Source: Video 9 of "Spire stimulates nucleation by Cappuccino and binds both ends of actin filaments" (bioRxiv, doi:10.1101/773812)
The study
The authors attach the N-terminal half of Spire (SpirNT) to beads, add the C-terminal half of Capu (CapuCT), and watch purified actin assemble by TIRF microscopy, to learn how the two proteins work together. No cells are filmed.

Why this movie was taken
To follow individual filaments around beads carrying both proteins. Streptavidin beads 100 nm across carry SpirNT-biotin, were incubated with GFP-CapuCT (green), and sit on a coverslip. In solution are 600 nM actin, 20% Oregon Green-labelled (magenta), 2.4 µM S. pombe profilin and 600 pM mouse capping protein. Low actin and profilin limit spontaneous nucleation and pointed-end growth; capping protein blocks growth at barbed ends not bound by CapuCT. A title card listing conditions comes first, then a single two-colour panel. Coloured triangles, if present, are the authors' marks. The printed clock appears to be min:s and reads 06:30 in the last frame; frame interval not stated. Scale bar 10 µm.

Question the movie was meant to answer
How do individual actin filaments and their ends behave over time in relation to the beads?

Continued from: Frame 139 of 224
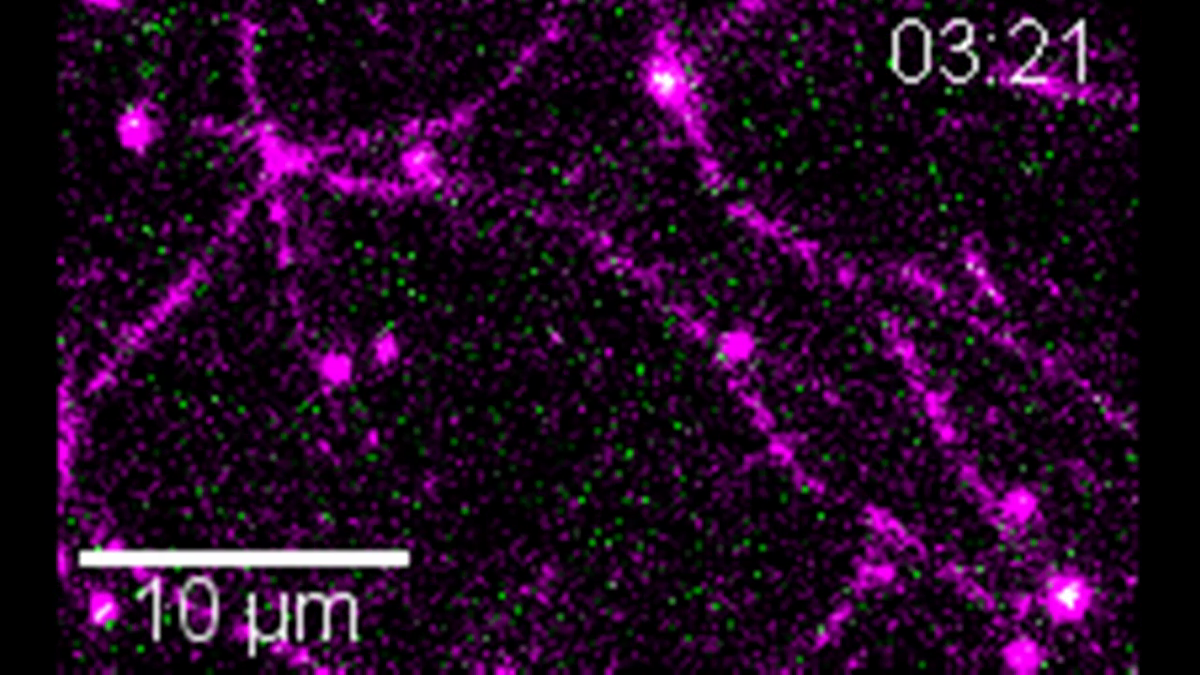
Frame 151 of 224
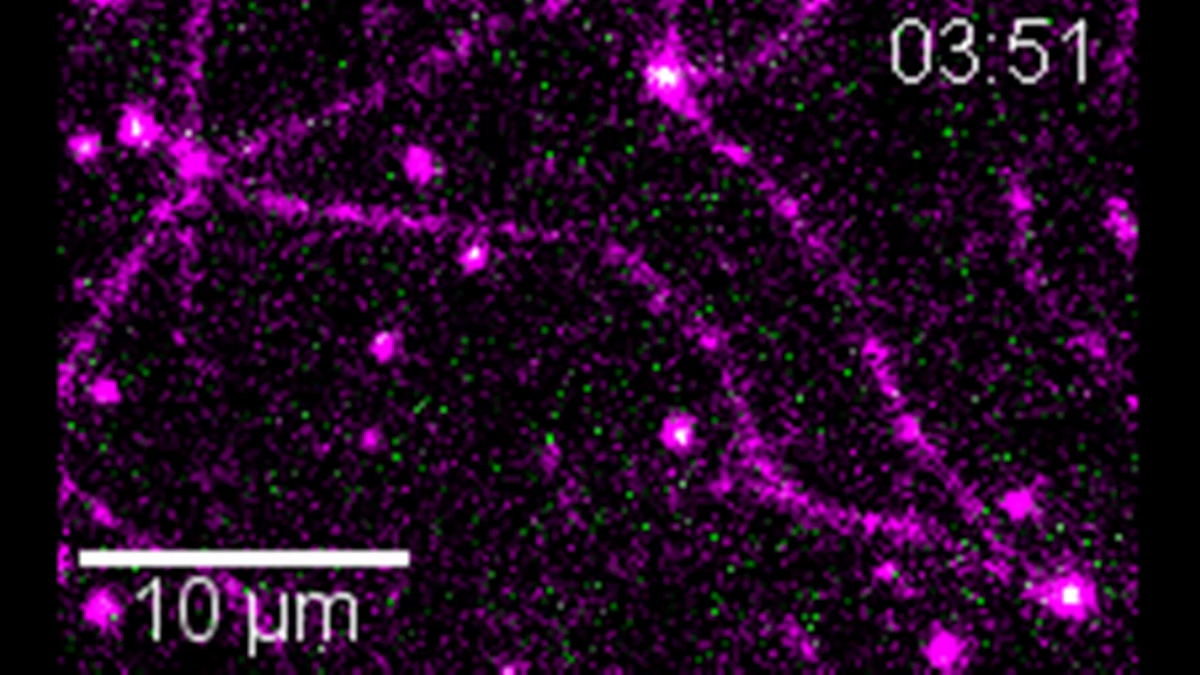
The second bead's hold on its filament now looks lasting. The bridge first joined at 02:39 still reaches this GFP-CapuCT-bearing bead at 03:51, about 72 s later, and its free length swings from sharply bent to nearly straight around that attachment, still near 20 µm. At 03:45 the bridge seems to run to the spot beside the original bead, but by 03:51 it passes that spot toward the original bead, so a separate anchor there is unlikely.

The tip of the other long filament now samples the third bead. A shaft runs into that GFP-CapuCT-bearing bead at 03:24–03:30, the tip points 2–3 µm to one side of it at 03:39–03:45, and by 03:51 the filament reaches it again, about 34 µm from the original bead. This repeats what happened at the second bead: an end that grew across the field touches, swings away and returns.

The long shaft bends sharply between 03:39 and 03:45. That is too fast for insertion and probably reflects thermal slack. The mobile spot lies about 2 µm off this shaft by 03:45, so its contact was probably temporary. Where filaments converge without clear GFP, the junction shifts about 2.5 µm and changes shape, suggesting crossing filaments more than a CapuCT anchor.

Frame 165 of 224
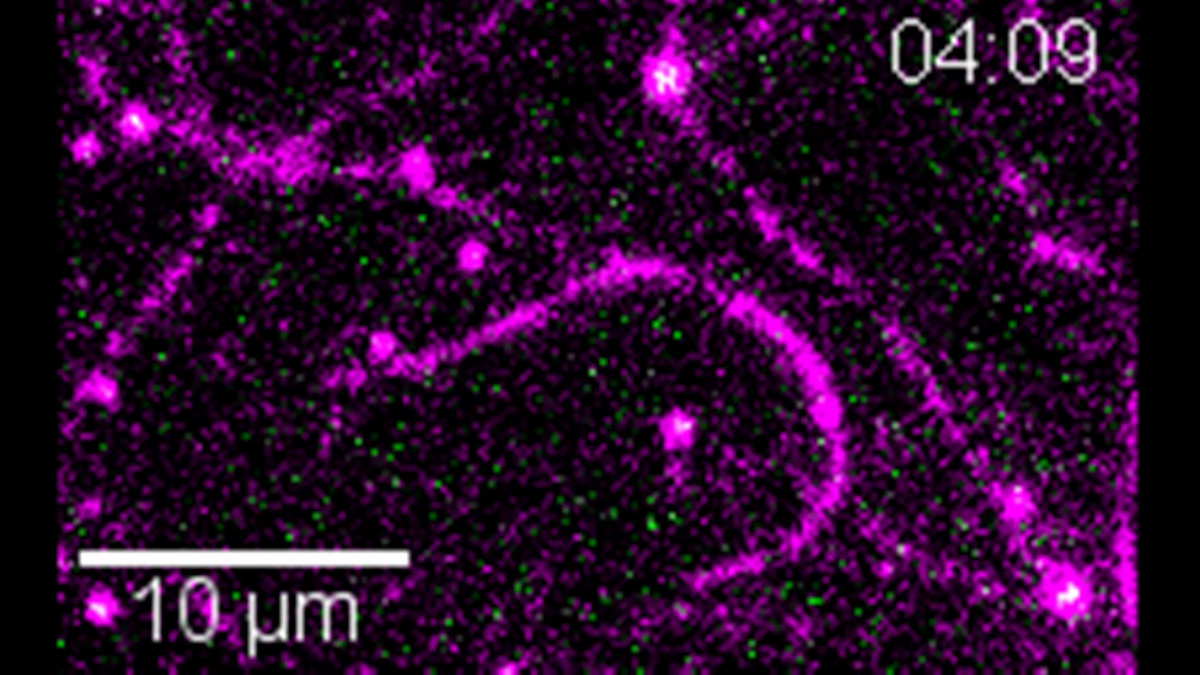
A third GFP-CapuCT-bearing bead now appears to hold the far end of the original bead's longest filament. The shaft has joined it since 03:51, at the place the authors mark at 03:54, and is still joined at 04:09, about 18 s, no longer than contacts that failed earlier, so capture is only probable. The crossing beside it slides about 3 µm while this contact stays put, supporting overlapping filaments there instead of an anchor. This end had been growing at about 0.08 µm per second, so it is probably barbed, and SpirNT on the third bead may have taken it over from CapuCT.

The second bead keeps its bridge for about 90 s as the shaft bows and straightens by 04:09, so that hold looks stronger.

A brighter filament, roughly 23 µm long, has meanwhile swept or settled into view across the long one. It is coiled at 04:00 and forms an open arc by 04:06–04:09, with one end hanging about 11 µm from the original bead. The fainter long shaft can still be followed beneath the arc to that bead, so this is a newcomer, probably from solution, and no release has occurred. Neither of its visible ends carries clear GFP.

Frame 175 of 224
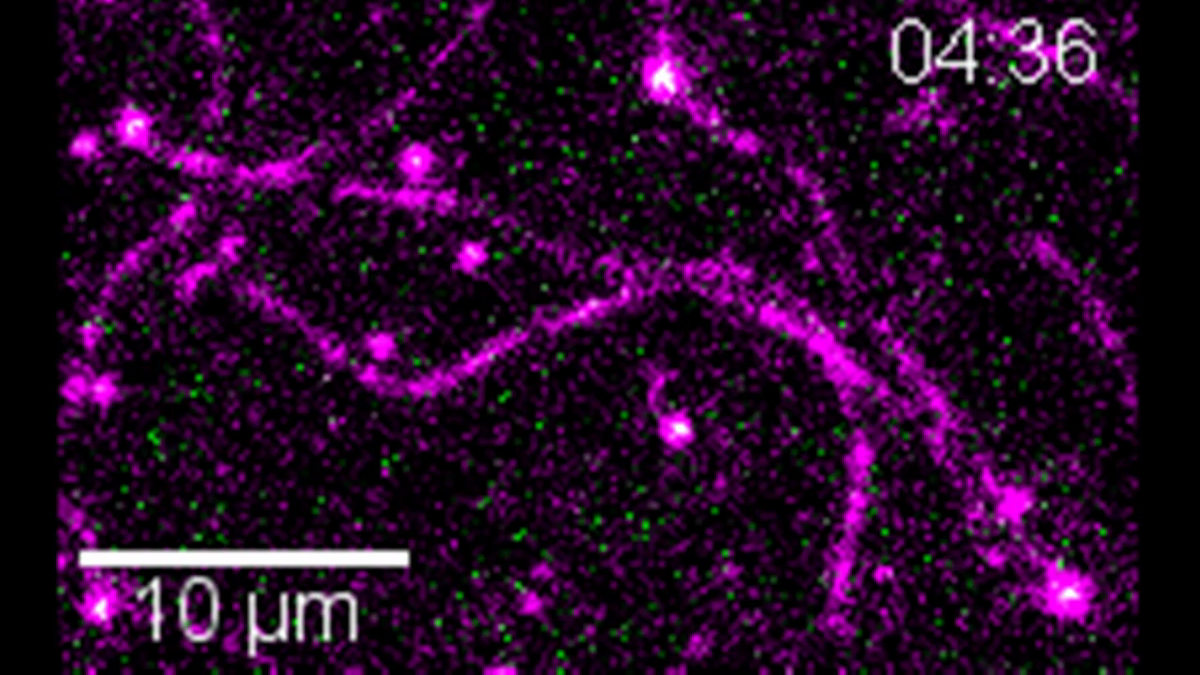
Two bridges persist while a loose filament swings over them. Between the original and second beads a faint path of about 20 µm can be followed throughout, partly along the bright arc at 04:24–04:30. A shorter filament rooted at the original bead or its neighbouring spot shows a separate tip beside it, first hooked and then pointing outward. That shorter filament makes the bridge look broken, although two filaments swinging into and out of line cannot be excluded. The second bead has kept a filament for nearly two minutes.

The third bead retains its shaft to 04:36, about 45 s, even as it curls sharply near the bead at 04:24. From it a faint filament runs about 34 µm back to the original bead, separating from the arc at 04:15–04:21 and again by 04:36. Neither bridge bows out, although continued growth would have added about 2 µm of slack to each. Growth has therefore probably stopped in both, as expected if SpirNT has replaced CapuCT at the captured barbed ends.

The arc's fork toward the original bead is this second bridge emerging from under it. The arc's far end seems several micrometres longer, partly perhaps by growth but mostly because filament settled into view.

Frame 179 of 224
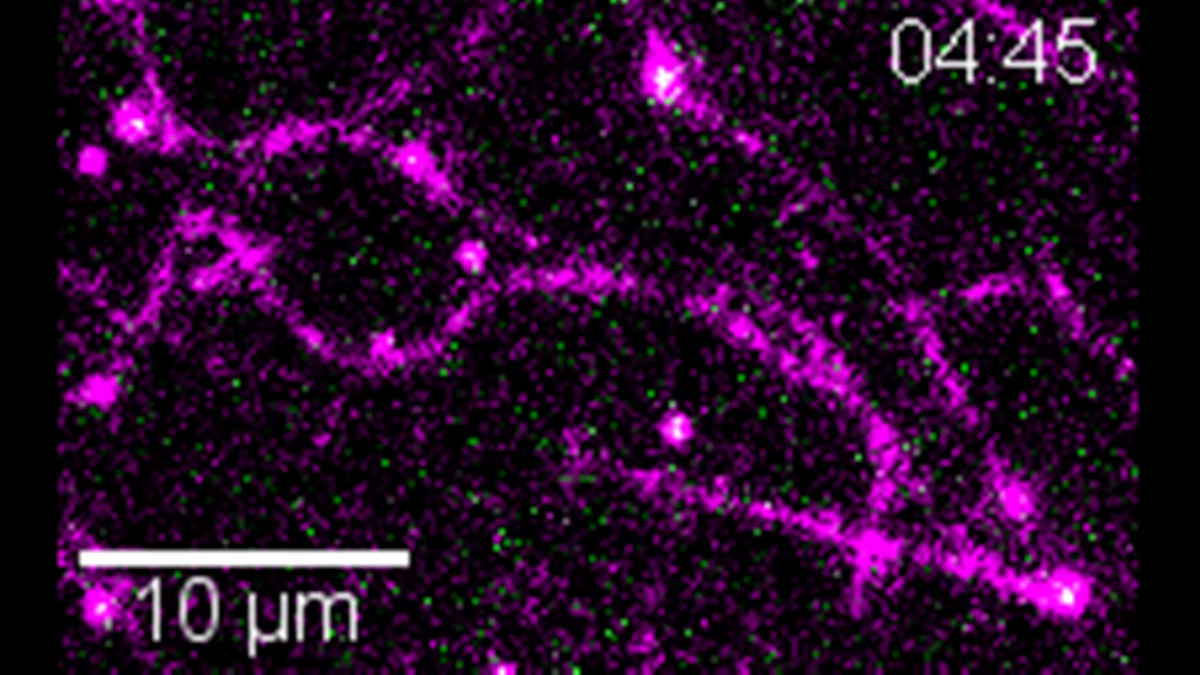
The original bead anchors a further long filament, and between 04:39 and 04:45 it swings clear of the overlapping shafts. It now points back from the bead for roughly 15 µm, crossing the hanging end of the long arc, which persists beside it as a separate filament. Thermal pivoting about a SpirNT anchor is likely, although a filament settling into view would look similar. The bright crossing is probably simple overlap.

The third bead keeps its shaft through 04:45, about 54 s after contact, while that shaft arches in the other direction. The second bead also retains its near shaft, but the bridge beyond it becomes faint in the middle at 04:39–04:45, although its outline still leads to the original bead.

A separate GFP-CapuCT-bearing bead had a roughly 1.5 µm filament at 04:36. By 04:39 only a faint streak lies apart from it, and none is clear at 04:45. Detachment and movement out of the TIRF layer both remain possible.

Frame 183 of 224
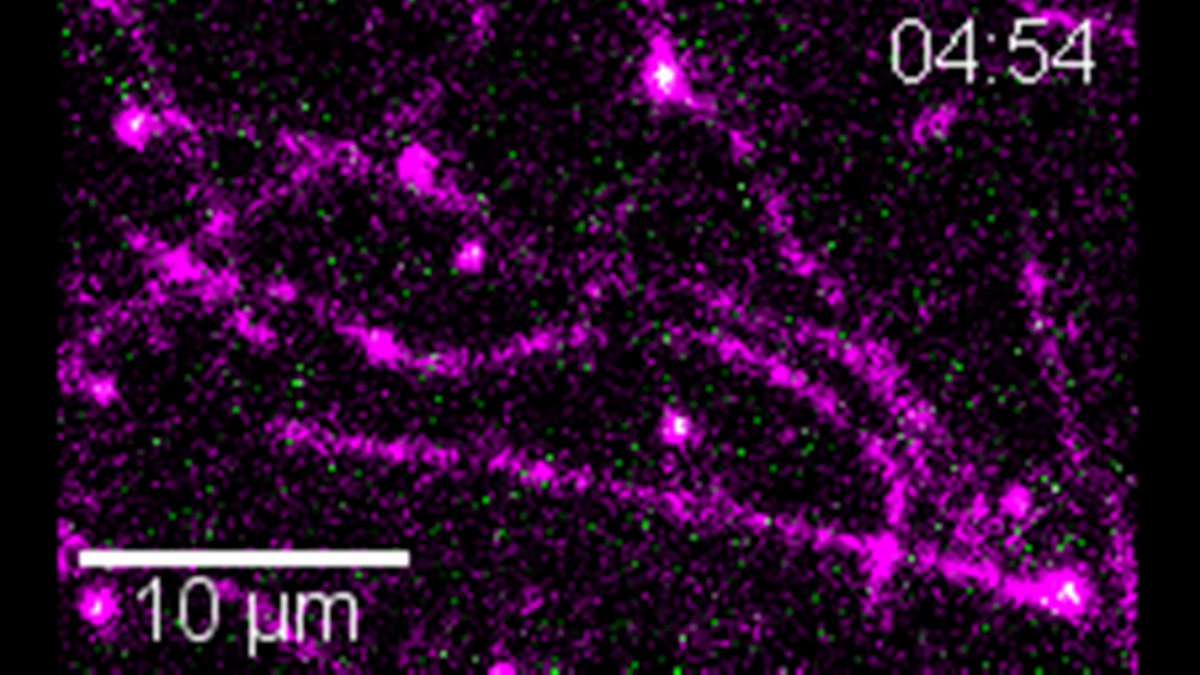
The original bead still grips its further long filament, and much more of it has now come into view. The shaft is visible for roughly 15 µm at 04:45, about 21 µm at 04:51 and about 25 µm by 04:54. The growth measured earlier on this bead's filaments would add under 1 µm in 9 s, so the filament is probably settling into the TIRF layer as it straightens. The arc and its hanging end persist across this shaft, so the two simply overlap. The newly visible far end shows no persistent GFP, but neither did the ends that grew, so this does not tell whether CapuCT is there.

Both bridges remain. The shaft from the second bead can be followed back toward the original bead at 04:51, though it is thin in places. A faint path of about 34 µm still joins the third bead to the original one through 04:54, with many filaments shifting and dimming around it. The arc also changes curvature around a bright spot that stays put, possibly a weak tether or chance overlap.

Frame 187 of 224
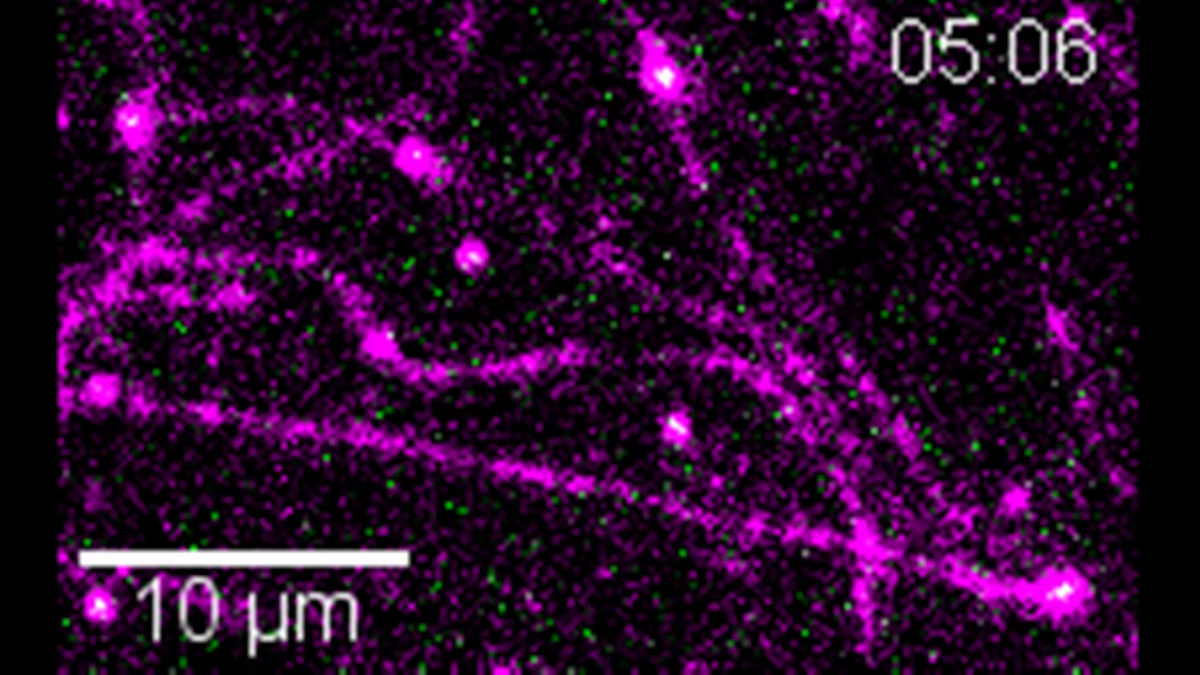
The original bead's newly visible long filament now spans about 30 µm and reaches another bright spot that may be a bead, an encounter that could lead to capture. The visible shaft gains roughly 5 µm between 04:54 and 05:00, about ten times the growth measured on other filaments, so its end has probably settled into the TIRF layer. The shaft still meets or passes close to the spot at 05:06, but 6 s is shorter than contacts that failed before. The filament may even run past it, so side contact or chance overlap remains possible.

The arc bends sharply at the same stationary spot as before while its shafts on either side shift. That strengthens the idea of a tether along its side, although GFP there is too weak to assign it to CapuCT. Beyond it, the crossing filaments open into an arch and then spread into separate strands, as independent filaments would.

The second bead's filament pivots but remains attached. The third bead keeps a shaft as well, and the faint path from it to the original bead is still about 34 µm long at 05:06, with no slack to suggest renewed growth.

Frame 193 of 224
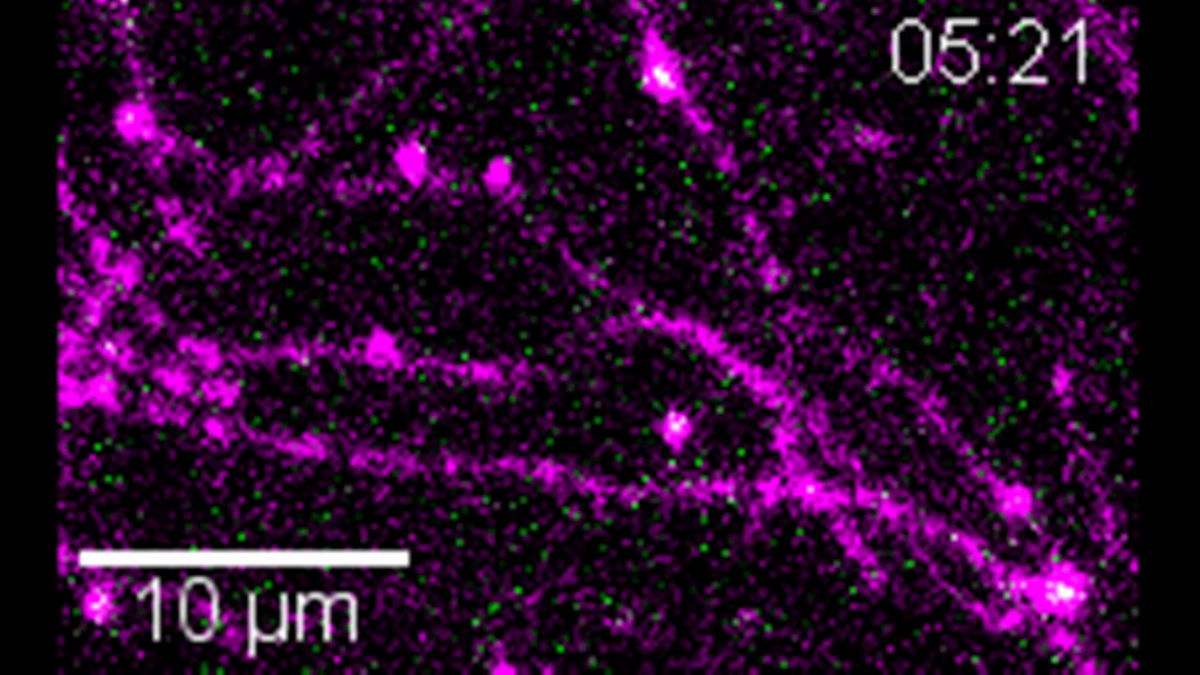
The original and second beads keep their grip while the filaments between them swing into new alignments. The original bead's further long filament goes from nearly straight to wavy by 05:15, yet still runs to or just beside its far spot at 05:21. That contact is now about 20 s old, but other strands crowd the spot, so end-capture remains unproven.

By 05:21 the long arc shows a gap of roughly 3 µm. Its part nearest the original bead now lines up with a strand already faintly visible at 05:15, probably the filament held by the third bead, which favours separate overlapping filaments over breakage. The arc's other part still passes through the stationary spot, but its kink has relaxed, so a tether there is possible but need not be forcing a bend. A mobile spot moves about 2.5 µm by 05:15 and stays beside the new strand, perhaps bound.

The bridge from the second bead runs into or over the original bead's neighbouring spot at 05:15 and 05:21, so that spot is again a possible anchor. The second bead has held this filament for about 2 min 40 s with its span still near 20 µm, so any growth has stayed undetectable since capture.

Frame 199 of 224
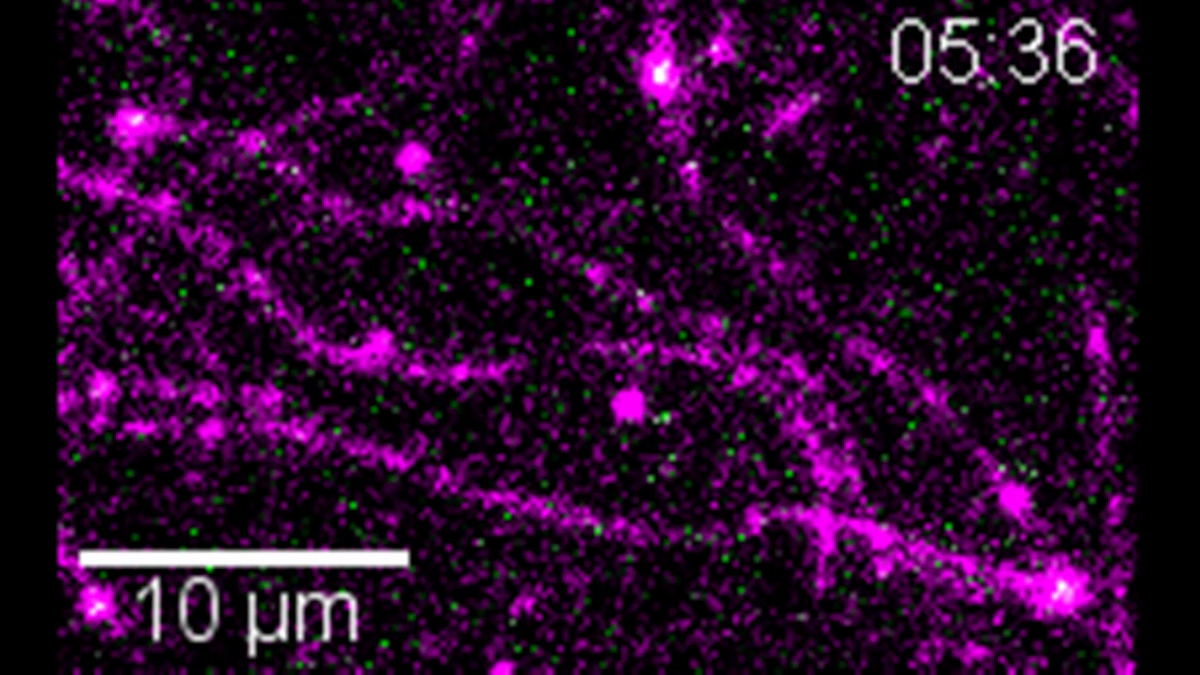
The original bead keeps its grip while its filaments fluctuate, but the supposed tether along the long arc now looks wrong. By 05:30 the strand passes roughly 2 µm to one side of the stationary spot, then overlaps it again at 05:36. A filament swinging past a particle on the glass explains this better than binding, so I should withdraw that tether and the idea that it caused the kink. The mobile spot beside the newer strand is gone by 05:24, arguing against stable binding there too.

The original bead's further long filament still reaches the neighbourhood of its far spot, but by 05:36 it appears to pass about 1 µm beside it, weakening the case for end-capture. The short free end hanging from the crossing lengthens and then shortens by a few micrometres within 12 s, probably by moving in depth, because growth would add only about 1 µm in that time.

The bridge from the second bead still passes through or close to the original bead's neighbouring spot as it bends, so the spot may help anchor it. The second and third beads each keep a shaft through 05:36.

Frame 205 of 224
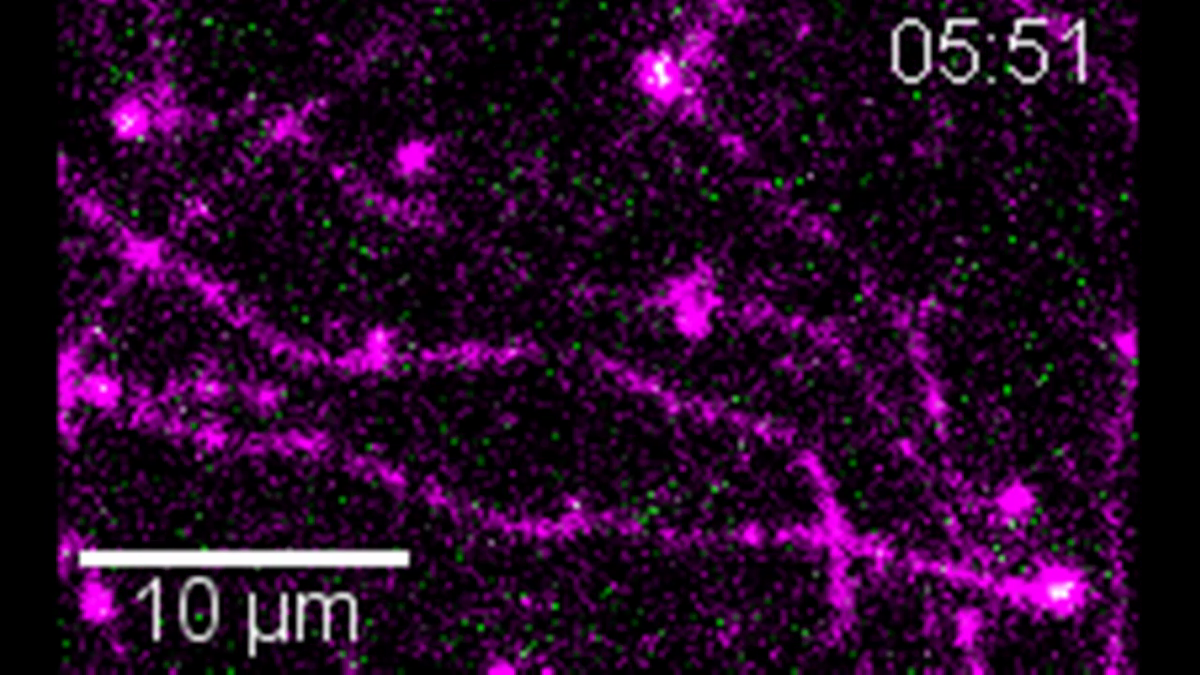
The original bead keeps its filament through another round of thermal swinging, but capture at that filament's far spot looks less likely. By 05:45 the shaft runs straight about 1–1.5 µm to one side of the spot, while a separate short strand at the spot points first toward the long arc, then along the shaft. The spot probably touches another filament, and I should not count this as the original bead's filament being captured.

The arc's crossing slides roughly 2 µm toward the original bead by 05:45 and returns by 05:51, with the hanging end in view again. Filaments sliding over each other explain this better than a fixed junction.

The second bead has now held a filament for about 3 min 10 s, though its outer length fades by 05:51. At 05:45 two shafts converge near the original bead's neighbouring spot. One belongs to this bridge, and the other can be followed, faintly, some 34 µm to the third bead. Neither clearly joins the spot by 05:51. Both spans are still close to their lengths at capture, which fits barbed ends that no longer grow once a bead holds them.

